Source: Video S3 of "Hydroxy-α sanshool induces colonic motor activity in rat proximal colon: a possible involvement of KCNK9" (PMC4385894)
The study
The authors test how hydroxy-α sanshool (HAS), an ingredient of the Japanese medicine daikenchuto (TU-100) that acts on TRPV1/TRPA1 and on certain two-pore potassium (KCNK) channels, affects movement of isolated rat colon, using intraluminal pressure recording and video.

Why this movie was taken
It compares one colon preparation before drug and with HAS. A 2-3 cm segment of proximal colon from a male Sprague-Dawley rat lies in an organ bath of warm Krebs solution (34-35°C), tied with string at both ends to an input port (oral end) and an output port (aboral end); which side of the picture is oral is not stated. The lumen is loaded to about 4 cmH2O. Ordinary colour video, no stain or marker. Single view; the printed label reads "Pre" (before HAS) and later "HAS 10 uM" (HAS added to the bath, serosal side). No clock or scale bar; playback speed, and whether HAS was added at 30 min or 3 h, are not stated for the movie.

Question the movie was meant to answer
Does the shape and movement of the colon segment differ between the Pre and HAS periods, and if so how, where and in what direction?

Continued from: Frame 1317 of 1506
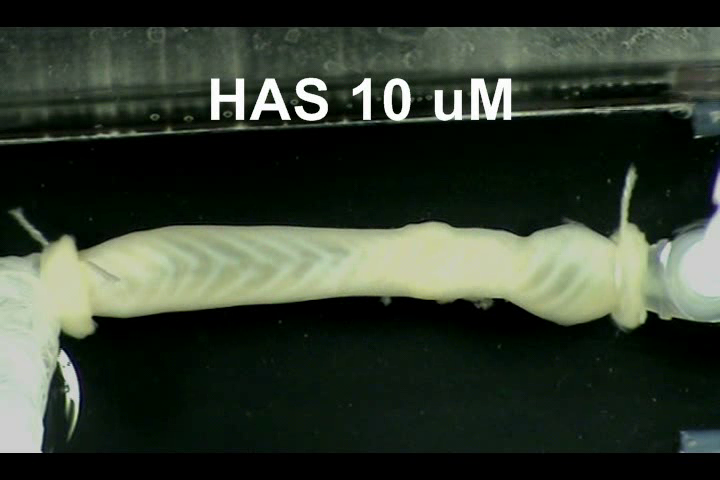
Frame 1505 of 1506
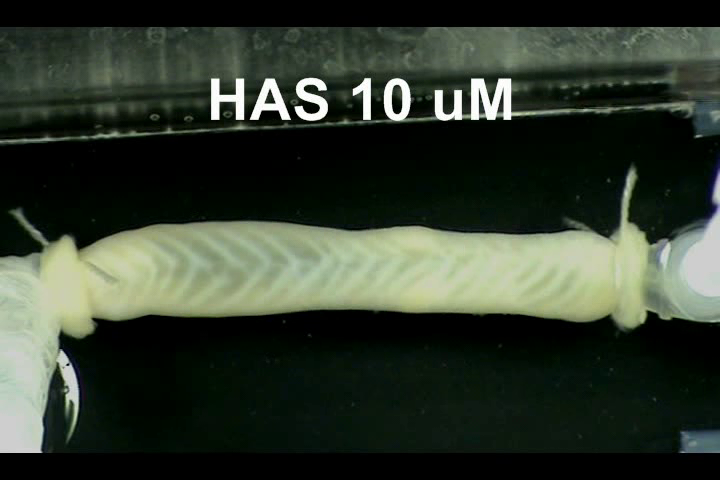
The circular muscle lets this wave fade beside the clear-connector tie, and the colon returns to a nearly quiet but only partly refilled state. The creased shoulder flattens first, as the last chamber narrows by about a tenth and the contracted band opens toward the same width. Release then creeps forward: fold chevrons reappear past mid-length and finally, faintly, through most of the former band, leaving only a pale, weakly toned remnant and the gathered collar. The estimated volume climbs slowly and steadily, at about the same rate as in the previous pause, to just over half its pre-drug value. The muscle makes only very faint ripples.

No new contraction starts at the cannula tie, although the gap since the last start already exceeds the one before the first HAS wave, if playback is constant. Whether it will match the first long gap cannot be seen. Both HAS waves emptied about half the segment and both were followed by slow refilling, so a wall too little stretched to trigger the next wave is a simple explanation for the pauses. Weaker excitatory drive or stronger nerve-mediated inhibition could also contribute. Under HAS, this colon probably fires less often but more forcefully, from the same end and in the same direction; one preparation cannot separate these causes or exclude drift over time.

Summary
The isolated colon repeatedly organises circular-muscle contractions that start at the cannula tie and travel toward the clear-connector tie. Before HAS, a deep ring separates two distended chambers (frame 1), travels and fades, and a second contraction begins near frame 55. HAS is pipetted into the bath at about frames 97–106, during that contraction; it becomes a discrete ring by frame 237 and fades by about 390. These two waves mainly shift fluid back and forth: the volume estimated from the outline stays within about 8%. The first wave to start under HAS begins near frame 375, builds in pulses about 20 frames apart, holds half the colon as one long neck, and expels about half the volume by frame 589. The colon then refills slowly while small ripples, about 32 frames apart, spread both ways near the clear-connector end. The next wave starts near frame 1090, sweeps past mid-length by 1129, again halves the volume, then slows and fades by 1505. In rat colon, ripples match Cajal-cell slow waves and survive nerve block, whereas long propulsive waves need enteric nerves (PMC3618275). In the study's lidocaine movie, large waves likewise give way to ripples. Playback speed is unknown, so frames are not times.

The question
Yes, in this preparation. Under HAS the contractions become longer, more sustained, more strongly emptying and less frequent, while origin and direction stay the same. At its broadest, narrowed wall covers about 23% of the colon in the wave under way at HAS addition, then 53% and 71% in the two HAS waves. Wall a third of the way along stays narrow for about 50, then 145 and 155 frames. Starts are about 320 frames apart across drug addition, then about 715. In the study's separate control movie, starts are a fairly regular 54–70 s apart, at most about 28% of the wall is strongly narrowed, and volume losses reach roughly a quarter to a third. However, the Pre section is short, the oral end is unknown, and this is one preparation. Causation, mechanism and whether propulsion was aboral remain unresolved.

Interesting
First, the long pause follows the strong emptying. The starting wall was still only about four-fifths of its earlier width at frame 965, and the next wave began with the segment about three-quarters as full as at the previous start. Slow refilling may delay a stretch-triggered wave; inhibition or weaker excitatory drive is the alternative. I am confident of the pause and the volume loss, not the cause. Timed recordings with volume clamped, before and after tetrodotoxin or nitric oxide synthase blockade, could separate these.

Second, the ripples keep a steady period through the pause, so fast pacing probably continues while the large wave is missing. If they ran at the 9.5 per minute reported for rat ripples (PMC3618275), the two gaps would be roughly 1 and 2.4 minutes; this is a guess. Recording slow waves alongside diameter maps would test it.

Third, the wave at frames 1109–1129 raced past mid-length, then crept onward, and both HAS waves formed a gathered collar at about the same place. A regional change in excitability or wall mechanics is possible; handling injury is an alternative. I am fairly sure of the pattern. Diameter maps, reversed mounting and histology of that patch would test this.

